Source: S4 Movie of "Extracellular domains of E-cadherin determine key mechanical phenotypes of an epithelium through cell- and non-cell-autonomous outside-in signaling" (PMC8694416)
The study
The authors express E-cadherin, or chimeras in which some of its five extracellular (EC) domains are replaced by those of cadherin-7, in S180 cells, which naturally lack cadherins. They compare cell-cell adhesion, cortical tension, cell sheet mechanics and migration.

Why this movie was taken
It tests one chimera, EE7EE (E-cadherin with only EC3 from cadherin-7, eGFP-tagged), in a substrate-free stretching assay. Cells are grown to near confluence in a 1 mm wide glass-bottomed channel with a central 0.5 mm constriction. Dispase, added over the middle only, cuts cell-substrate bonds, so that cell-generated tension is carried by cell-cell junctions; cells outside the treated window stay attached. Single transmitted-light panel, labelled "S180 EE7EE"; no fluorescence is shown. The methods give a 20x objective and 1 image per minute for 45 min to 1 h. The caption refers to movie 2 for acquisition settings, probably meaning movie 3 (1 image per minute, scale bar 100 µm), so interval and scale are not certain. No clock is printed.

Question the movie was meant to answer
How does a sheet of EE7EE cells behave over time once its attachment to the substrate is cut?

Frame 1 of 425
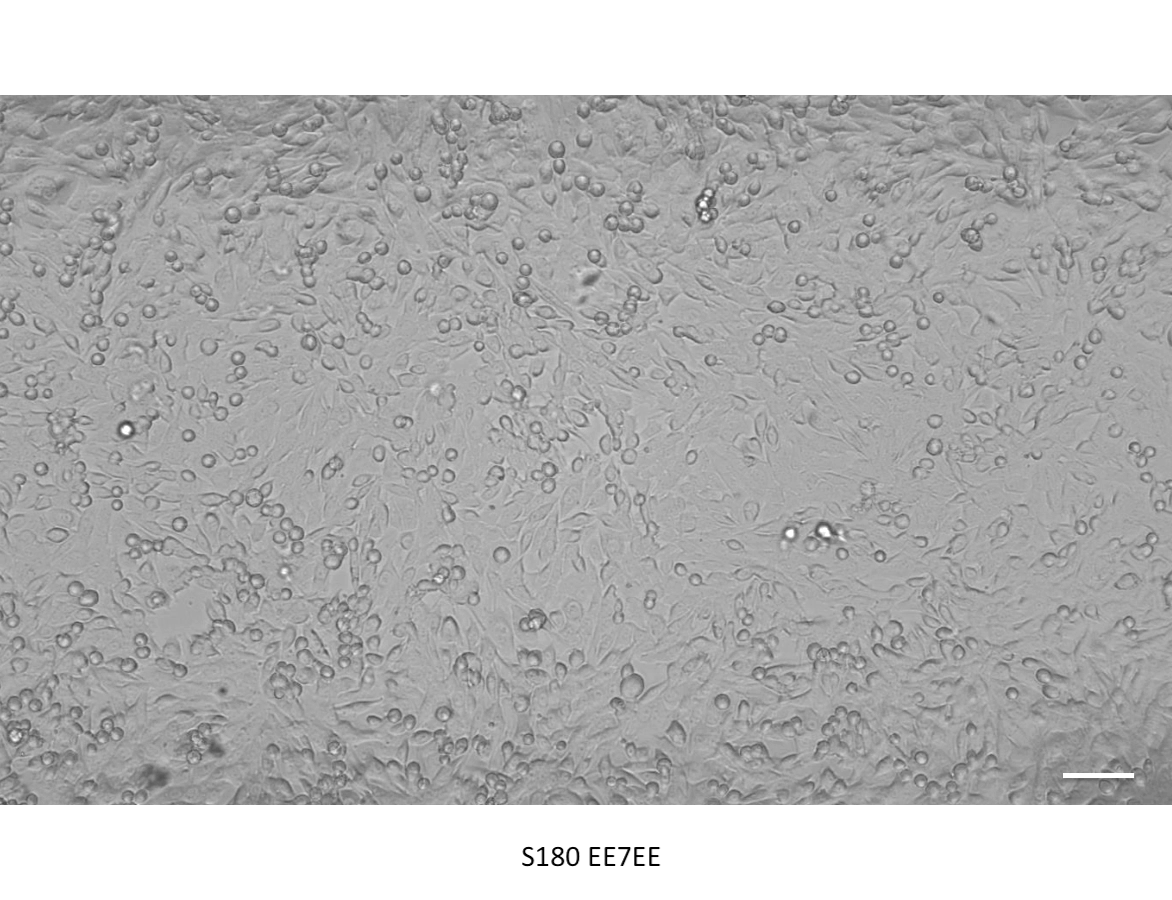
S180 cells are mouse sarcoma cells that normally lack cadherins, so the cadherin-mediated adhesion in this sheet depends on the introduced EE7EE. Its ectodomains bind those of neighbouring cells, while the cytoplasmic tail should couple through catenins to actomyosin. A spread cell normally balances its contractile pull against integrin anchorage to matrix on the glass and against its neighbours. Dispase cuts matrix proteins such as fibronectin, so in the treated window that pull must pass to the cell-cell junctions, with the still-attached cells outside serving as anchors. The test is whether junctions containing a cadherin-7 EC3 hold, stretch or fail under that load.

For now, the sheet is still anchored and nearly continuous. Most cells are thin, flat and spindle-shaped or polygonal, often aligned in local streams, which indicates working substrate adhesion. One small cell-free patch shows bare glass among the cells on one side, probably incomplete confluence rather than a tear. Many round, refractile cells sit singly or in short clusters on or among the spread ones; they may be dividing, poorly attached, dying or already loosening, and one frame cannot separate these. No collective retraction is evident. Without fluorescence, junctions and tension can only be inferred from cell shape and, later, movement.

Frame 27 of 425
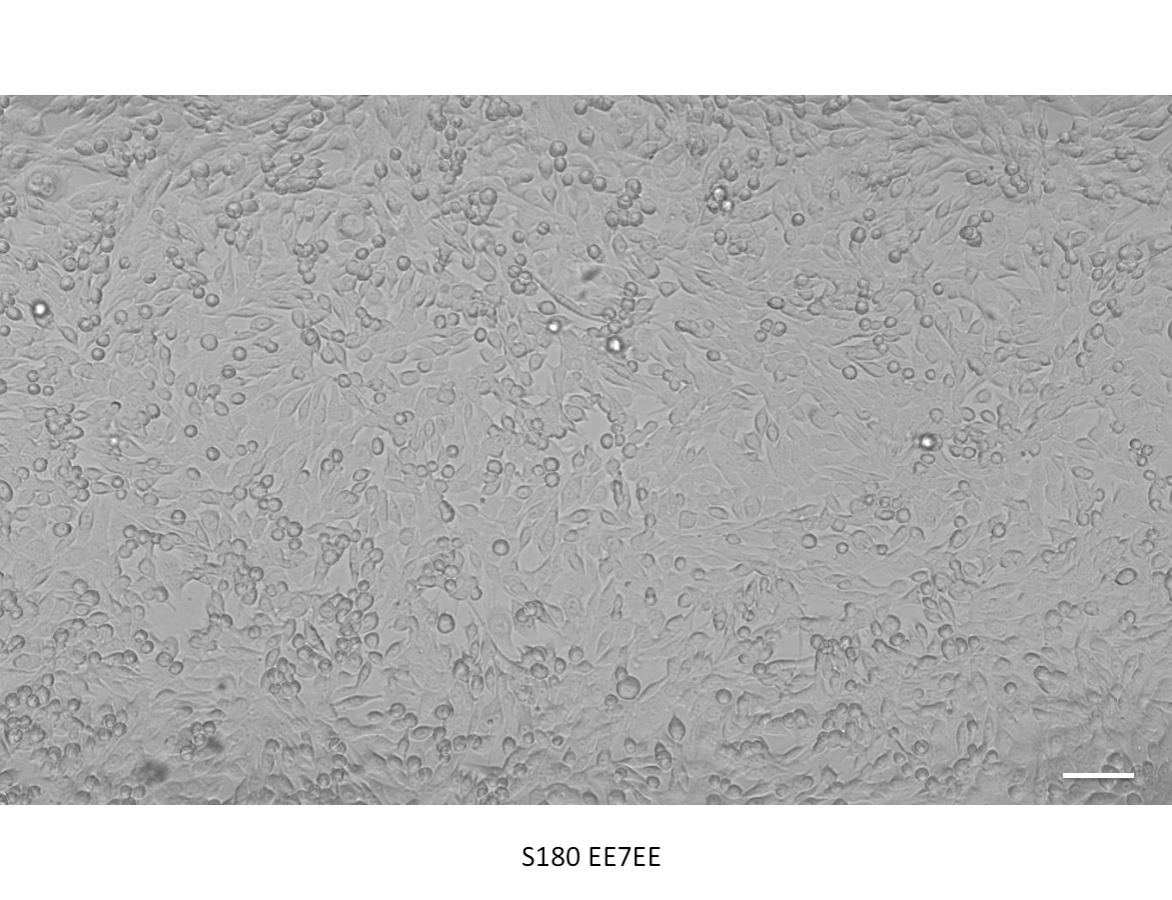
The sheet still holds its layout, and nothing here yet shows that dispase has released it. Spread cells that were almost flush with the glass now have sharper, more separate outlines, and small bare slits between neighbours are easier to see. Loss of matrix anchorage, with actomyosin drawing thin margins inward, would look like this. However, the plane of focus has changed too: round cells across the whole field lose their bright centres and gain dark rims at the same moment, and the whole view shifts by about 6 µm, if the bar is 100 µm. Early release is therefore possible but not demonstrated.

Most spindle cells and round clusters keep their places and neighbours, so tension has not produced a collective retraction or tear. The brightest round cells have left their spots and others have appeared elsewhere, so these were probably loose cells carried by the medium; the many duller round cells that stayed put are evidently held.

The change comes as one abrupt step after a view in which no cell moved, which suggests that each image is held for many frames, so its speed cannot be read here.

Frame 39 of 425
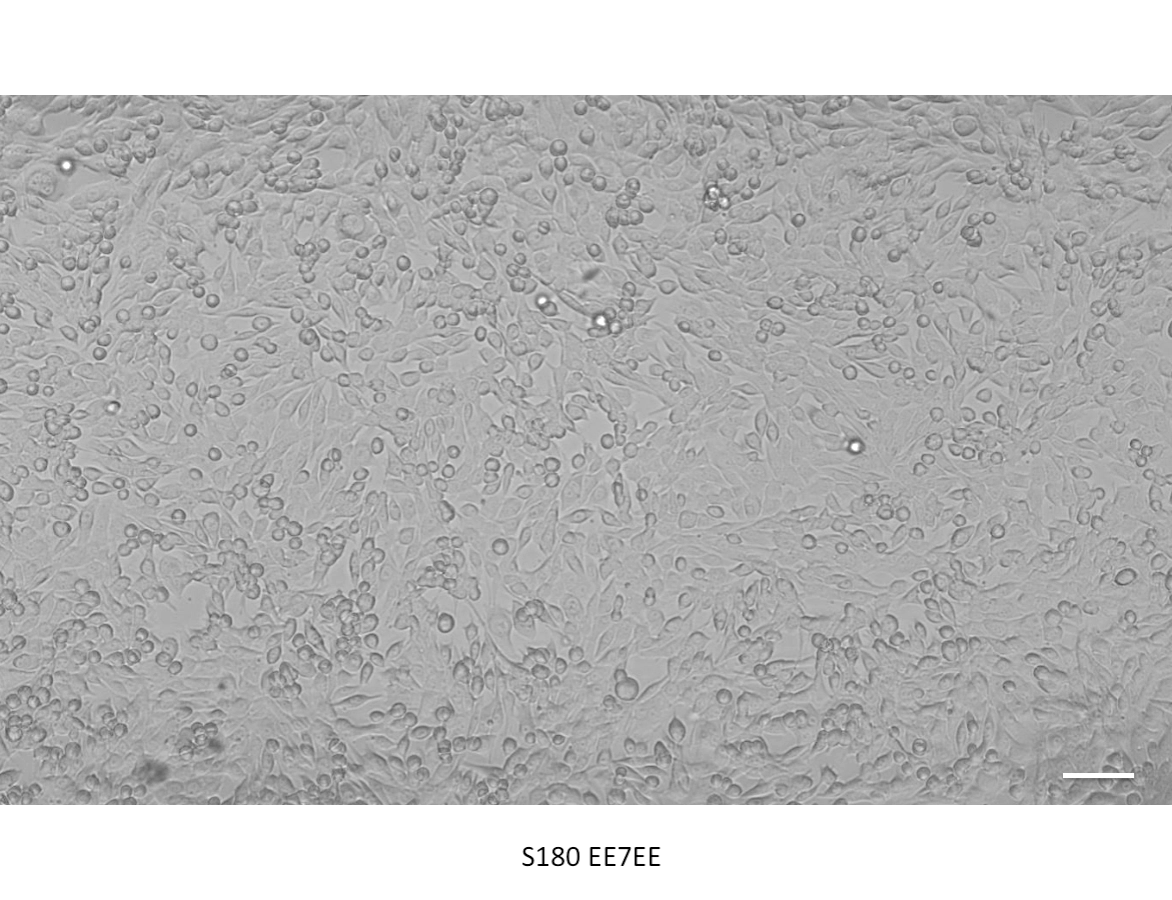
The sheet is still holding. Spread cells and the duller round clusters keep their positions and neighbours, and the bare patches in the middle keep nearly the same outlines, with only slightly crisper margins. Whatever substrate bonds dispase has cut so far, the remaining anchorage and the EE7EE junctions together still balance actomyosin pull; without knowing which cells have detached, the junctions cannot yet be credited with carrying the load.

The clear movement is confined to the brightest round cells. Two beside a long, thin strand shift together by a similar short distance, while another on the opposite side appears to travel about 100 µm over the spread cells, if the bar is 100 µm. If these images are a minute or so apart, that is far too fast for crawling, and the cells beneath do not move with them. This supports the earlier reading that they are unattached cells carried by medium, not cells pulled by tension in the sheet.

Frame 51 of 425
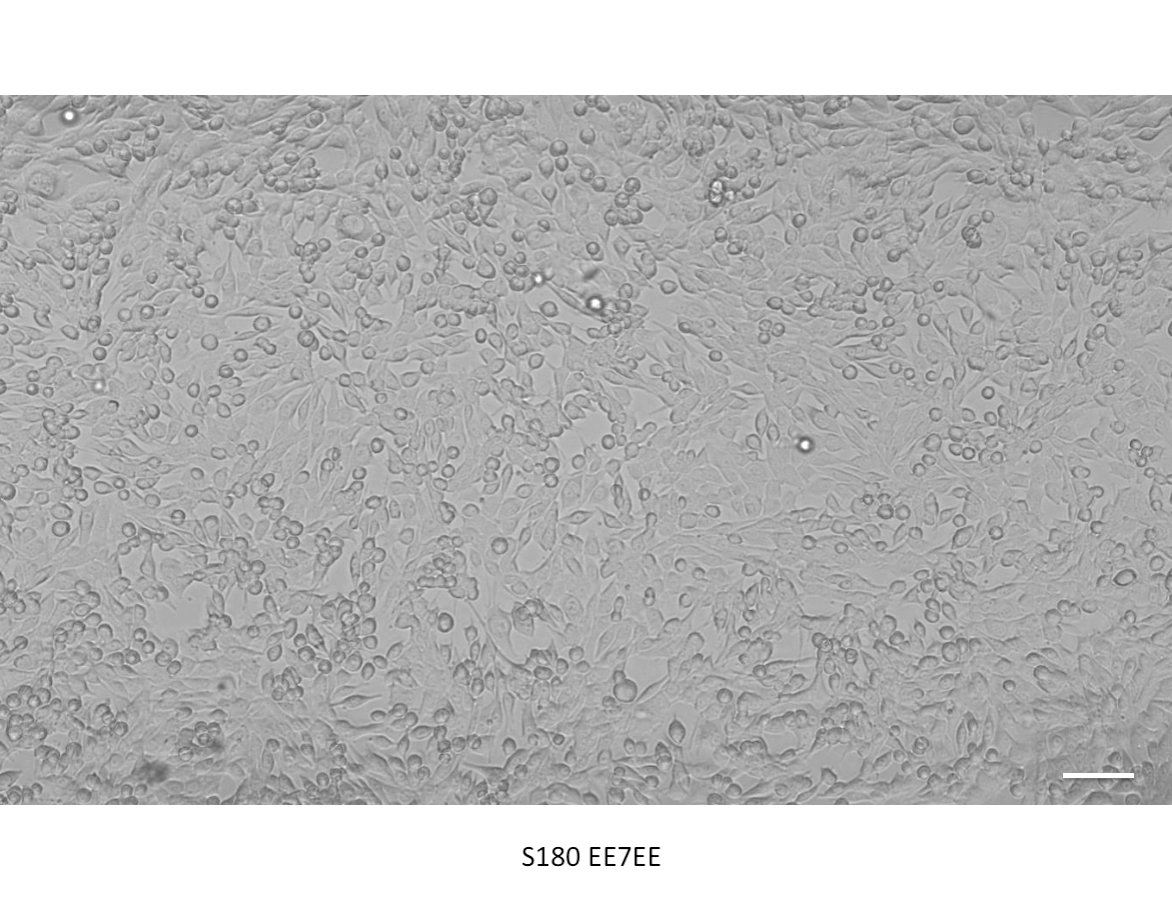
The sheet continues to hold its arrangement while single cells adjust at its weak points. Around the central bare patch, bordering cells look slightly more compact and the patch a little more open. This fits actomyosin drawing in edges that have no neighbour to pull against as matrix bonds weaken, though the change is small. Elsewhere, spread cells and duller round clusters keep their neighbours, so no tear is spreading and the sheet is not visibly shortening.

The bright cells again move in one step. One shifts about 70 µm, if the bar is 100 µm, over cells that stay put, and another near the edge moves as far in a different direction, so they do not share a sheet-wide pull. The pair beside the thin strand moves about 30 µm while the strand itself stays in place, so the pair is not carried by it. The pair and the farthest-moving cell continue roughly the way they went at the last step, as expected for unattached cells carried by a slow, locally varying drift of the medium. A bright trio rearranges without leaving its cluster and may be held there; whether EE7EE or matrix residue holds it cannot be seen.

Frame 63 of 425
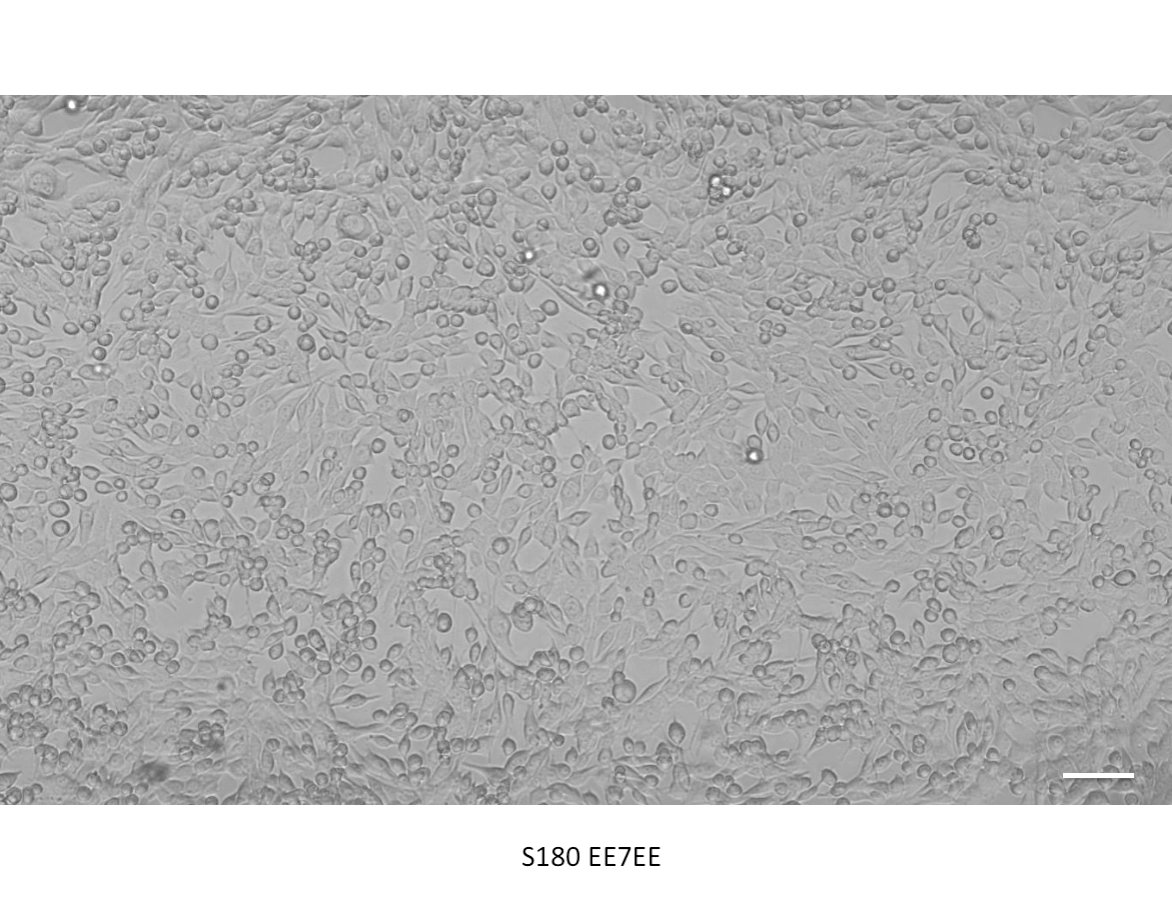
The sheet is loosening locally while its overall layout holds. Just beyond the end of the thin strand, cells that were flat and drawn out now look shorter and more crowded, with more bare glass beside them, and cells bordering the central patch are a little more compact as the patch opens slightly. Actomyosin is probably pulling in margins whose matrix anchorage dispase has weakened, with slack appearing first where neighbours were already sparse. Because most neighbours keep their contacts and there is no sheet-wide shift, EE7EE junctions have not visibly failed. Remaining substrate bonds could still explain that stability.

The bright cells give a different signal. Four, including the pair beside the strand, move roughly toward the same side, by up to about 40 µm if the bar is 100 µm, while the strand again stays put. A fifth moves about 70 µm another way, much as it did at the last step. Steady drift in a medium whose flow differs from place to place fits this better than a pull from the sheet.

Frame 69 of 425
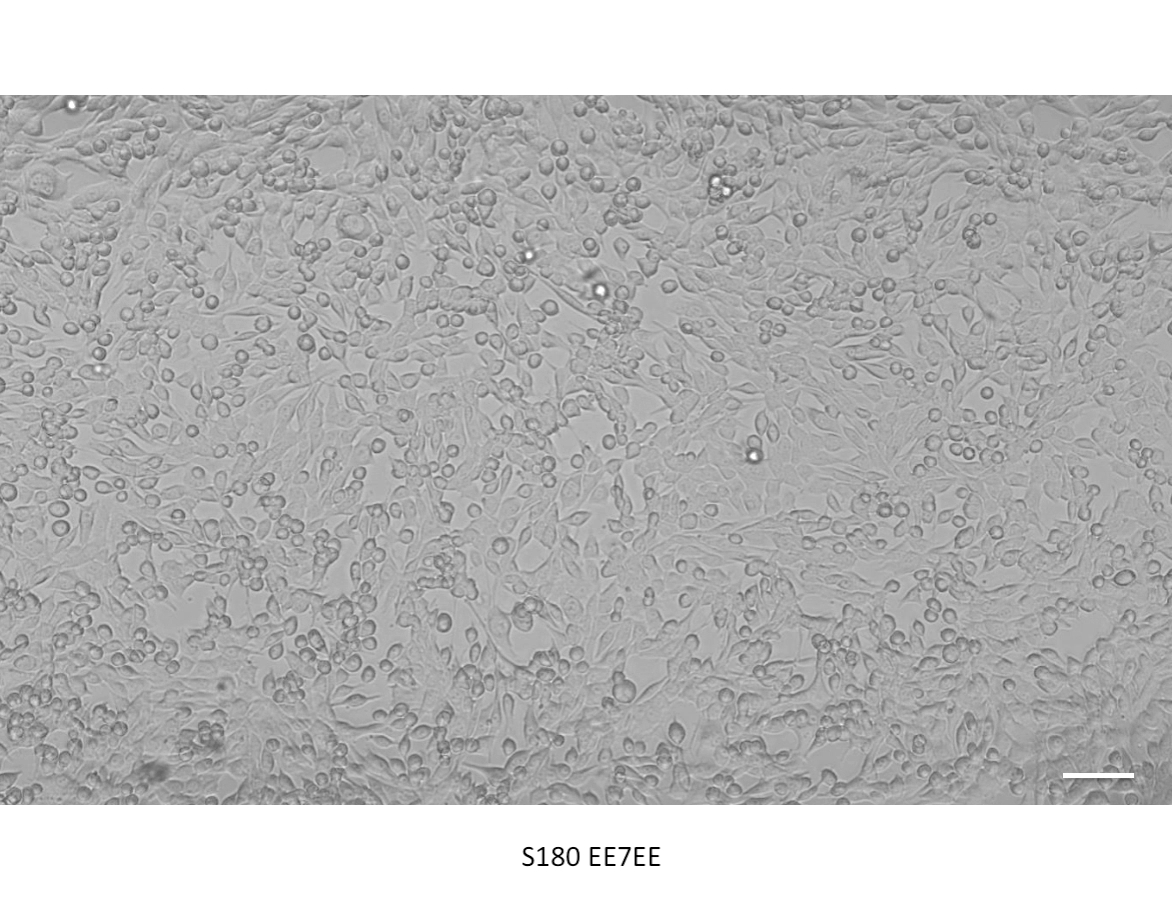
The sheet shows no visible change over this interval, and this stillness says nothing about how well its junctions hold. Spread cells, the margins of the central bare patch and the duller round clusters all stay in place, but so do the brightest loose cells, which shifted at every earlier step and would be expected to drift if time had passed. The likeliest explanation is that one recorded image is being held, as suspected earlier, so little or no biological time separates these two views. Dispase digestion, actomyosin pull and the load on EE7EE junctions therefore cannot be judged to have paused or balanced here. The local loosening described in the last note remains the latest evidence on the sheet's state.

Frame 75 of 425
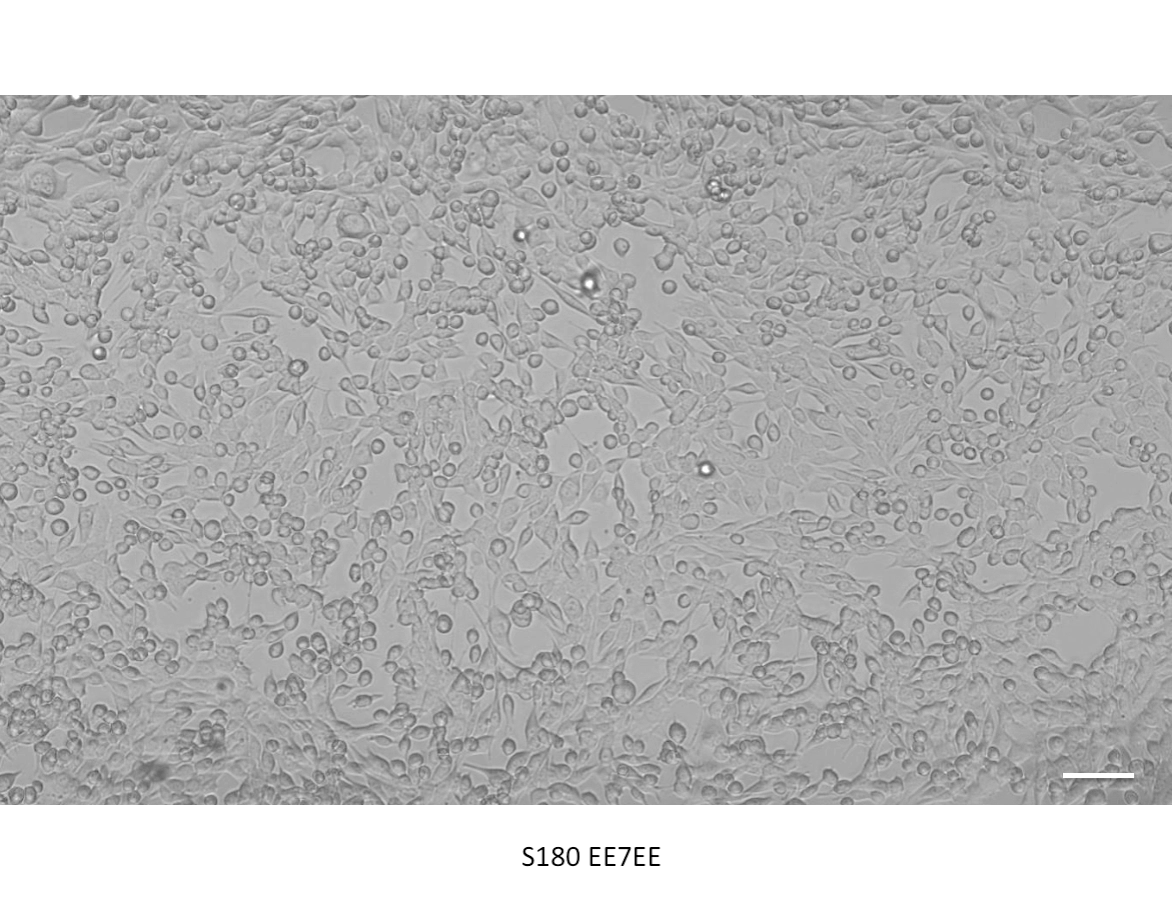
The sheet is now loosening at many sites at once, a broader step than the local slack near the strand and central patch. Bare areas have opened or widened between groups of cells across the field, while bordering cells have become shorter, rounder and more sharply outlined. Dispase has probably weakened enough matrix anchorage for actomyosin to pull in thin, spread margins. Some neighbours still touch in chains and clusters around the gaps, but others have parted, so cell-cell contacts, including any EE7EE junctions there, are not keeping the layer continuous. Whether junctions broke or those cells were barely joined cannot be seen.

Gaps are scattered, and most cell bodies stay near their places, so there is still no single spreading tear or collective retraction. One duller round cell beside a widening gap shifted about 35 µm, if the bar is 100 µm, and became more refractile, suggesting that some of the previously held cells are now coming loose. The simultaneous change after stillness supports a held image.

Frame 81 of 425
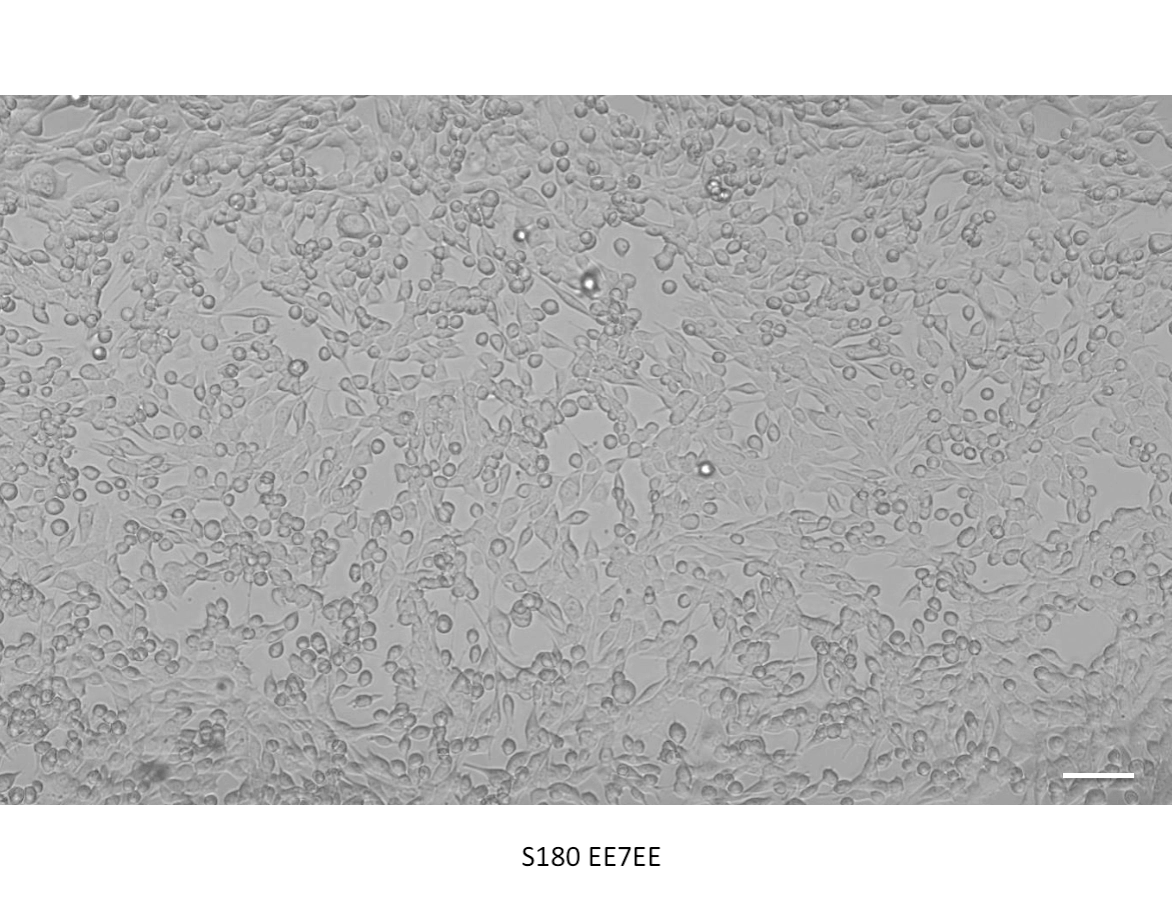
The sheet shows no visible change over this interval. The newly opened gaps keep their outlines, the rounded cells along them keep their shapes and neighbours, and even the brightest loose cells, which should drift in the medium if time passed, stay exactly in place. As in the earlier still stretch, a single recorded image is most likely being held, so little or no biological time separates the two views.

The stillness therefore cannot be taken as the loosened layer reaching a new balance between actomyosin pull, remaining matrix anchorage and EE7EE junctions, nor as a sign that the chains of cells still spanning the gaps are strong enough to stop them widening. The scattered opening in the last note remains the latest evidence.

